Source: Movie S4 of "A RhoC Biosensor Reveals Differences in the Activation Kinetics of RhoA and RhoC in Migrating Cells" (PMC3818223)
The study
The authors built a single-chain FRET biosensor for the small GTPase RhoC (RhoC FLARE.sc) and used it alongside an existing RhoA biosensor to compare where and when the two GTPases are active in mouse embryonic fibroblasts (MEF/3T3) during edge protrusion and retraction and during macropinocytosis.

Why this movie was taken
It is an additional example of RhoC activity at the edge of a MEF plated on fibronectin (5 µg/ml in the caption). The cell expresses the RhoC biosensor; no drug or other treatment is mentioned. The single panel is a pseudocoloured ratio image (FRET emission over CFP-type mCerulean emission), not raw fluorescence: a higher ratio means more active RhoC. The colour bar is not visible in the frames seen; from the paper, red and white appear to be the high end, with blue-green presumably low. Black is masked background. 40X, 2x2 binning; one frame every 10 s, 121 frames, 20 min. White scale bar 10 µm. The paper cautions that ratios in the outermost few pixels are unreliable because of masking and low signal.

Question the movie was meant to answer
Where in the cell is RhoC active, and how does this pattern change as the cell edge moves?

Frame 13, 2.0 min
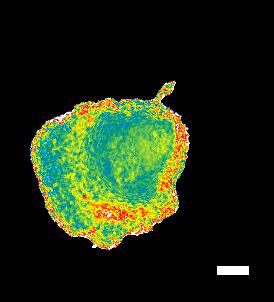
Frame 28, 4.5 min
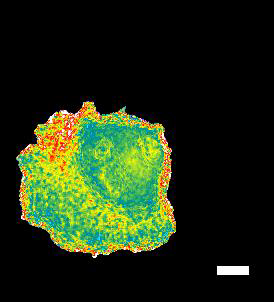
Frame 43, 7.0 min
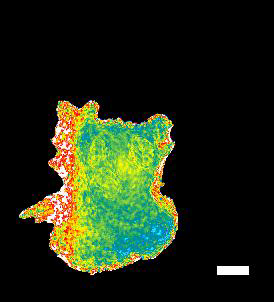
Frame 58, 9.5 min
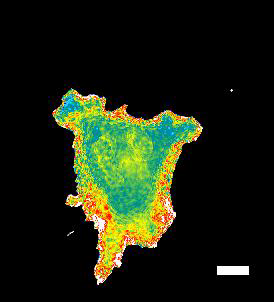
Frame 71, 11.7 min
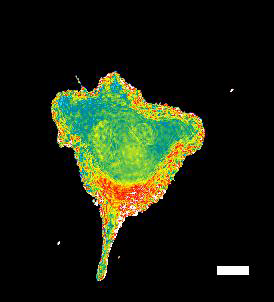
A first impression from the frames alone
RhoC activation travels around the cell edge and turns front into rear. Seen: the deep active zone fills the shoulder by about 3.7-4 min, the mid-front by about 5 min, the edge below the projection by about 6-7 min, the lower front by 8-9 min and the lower rear and tail base by 9.5-10.2 min. Retraction follows or accompanies it in most places. Neighbouring segments switch on in sequence rather than together, and the earliest segments have already faded when the last ones rise. Inference: a laterally propagating RhoC wave, or mechanical spread in which each retracting segment loads the next, reassigns polarity. The lower rear corner, which withdraws before it becomes deeply active, favours mechanical spread there. The background asks only about activity versus edge motion, not lateral propagation.

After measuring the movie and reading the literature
RhoC activity spreads along one retracting fibroblast edge
In one mouse fibroblast (1 of 3 cells examined for it), a several-micrometre-deep zone of active RhoC spreads stepwise along the old front over about four minutes, together with edge retraction, and then meets a separately activated region where the new tail forms.

This is one event in one of three RhoC cells, without perturbation: cause, direction and polarity control are untested.

The first reader saw deep RhoC activity move round a fibroblast as its old front became its rear. The order is real. A kymograph of the layer 2-6 µm inside the edge has one slanted band. Activity reaches half-maximum at the upper-left shoulder around 3-4 min, mid-front around 5 min and lower left around 6-7 min, with fixed or moving origin (rho 0.998 and 0.98). Shifting blocks of the edge independently in time rarely gives such order (p 0.0005-0.013), although the arc was chosen after viewing and a whole-waveform test gave p = 0.06. It is not the edge merely withdrawing onto a static interior band: at matched depth, 4-6 µm, the ratio climbs from 1.15 to 1.31 between 2 and 7 min.

The picture must be narrowed. The active region first expands, upper boundary fixed, and only later shuts off above. At fixed places on the dish it advances in steps: gradually between 3.3 and 4.7 min, then across the lower left nearly together at 7.3-7.8 min, mostly as the edge arrives. The lower and rear right arc then lights within about a minute near 9.5 min, a weaker arm comes from the other side, and part of that arc had lit independently earlier. The tail base lies where two zones meet. There is no constant-speed wave round the cell.

Activity and retraction are inseparable in the swept arc (r = -0.76 at zero lag), but weakly related over the whole cell (-0.35). Half-maximal RhoC comes about half a minute after edge reversal and generally before fastest retraction; at the lower/rear right the edge withdraws first. In some upper-left sectors the deeper layer rises first. Coupled Rho-contractility spreading fits best, but a mechanical wave that RhoC merely follows is a close rival.

S3, measured identically, has no such arc (0 against 12), but its edge hardly moves, so it is not a retraction control. S7 shows none in a weak test; RhoA movies cannot test it.

The paper reports heterogeneous RhoC and per-window correlations, not spread between neighbours; Figure S1 is only a sequence diagram. Nearest is PMC11378911: propagating waves of Rho activity with edge retraction in endothelial cells. What is left as new is the RhoC sensor, the fibroblast and the two-sided meeting at a forming tail, seen once.

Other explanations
1. RhoC follows a purely mechanical or adhesion-release retraction wave (about 25%). For: velocity zero-crossing travels too (rho 0.94) and precedes RhoC half-maximum by about 0.5 min; lower/rear right withdraws before deep activity; fixed tiles rise as the edge comes in. Against: deep layers rise before the margin at 130-170 deg. Not separable without perturbation.
2. Edge withdrawing onto a static active interior band (about 5%). Now tested: ratio rises at matched depth from 1.15 to 1.31, and the same lab tiles rise, for example y 64-70 from 1.20 at 3.7 µm depth (2 min) to 1.34 at 4.9 µm (7 min). Left over: most tiles peak only as the edge arrives.
3. Segments firing independently in order (about 7%). For: shear p = 0.06, the two near-synchronous steps, the earlier independent patch, no repeat. Against: onset-order null.
4. Optical or processing artefact, such as thickness or background subtraction (about 3%). Against: simultaneous aligned cameras and bleach correction, steady mean, effect to 6-8 µm, thin protruding lamella low. Raw channels are unavailable, so thickening during retraction is not fully excluded.

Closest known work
NEAREST, opened: PMC11378911 (passages), endothelial cells: 'propagating waves (Fig. 3J, Movie S10) of both Rho activity and edge retraction', and RhoB-sensor activity moving from interior to edge before retraction. Same: Rho and retraction travelling together, interior first. Left as new: RhoC sensor, fibroblast, a former front becoming a rear with two zones meeting at the tail base, in one cell. A contrast: there Rho rises before retraction onset; here half-maximum falls about 0.5 min after edge reversal.
PMC7380942 (passages): RhoA/Rac1 waves linking front and rear through the cell.
PMC10724141 (passages): Rho follows Rac during retraction; states that its Rho sensor detects RhoA, RhoB and RhoC alike; cites travelling waves of protrusion components.
PMC8942371 (passages): RhoA-GTP high before retraction; window averages.
PMC4766498 (passages): RhoA active in induced retraction.
PMC3305346 (passages): lateral edge and curvature waves in Dictyostelium.
PMC4857094 (passages): RhoC sensor in endothelium, no lateral wave in the passages seen.

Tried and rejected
Constant-speed wave round the perimeter: rejected, two near-synchronous steps. Travelling pulse at 3-7 min: rejected, it expands. Static interior band: tested and largely rejected. RhoC leading edge reversal: not found. Shear test inconclusive, p = 0.06. Arc-length kymograph drifted at the tail and had empty bins. Radius-based velocity replaced by normal edge velocity; first correlation run failed on missing values. S7 kymograph confounded by overlay and crop.

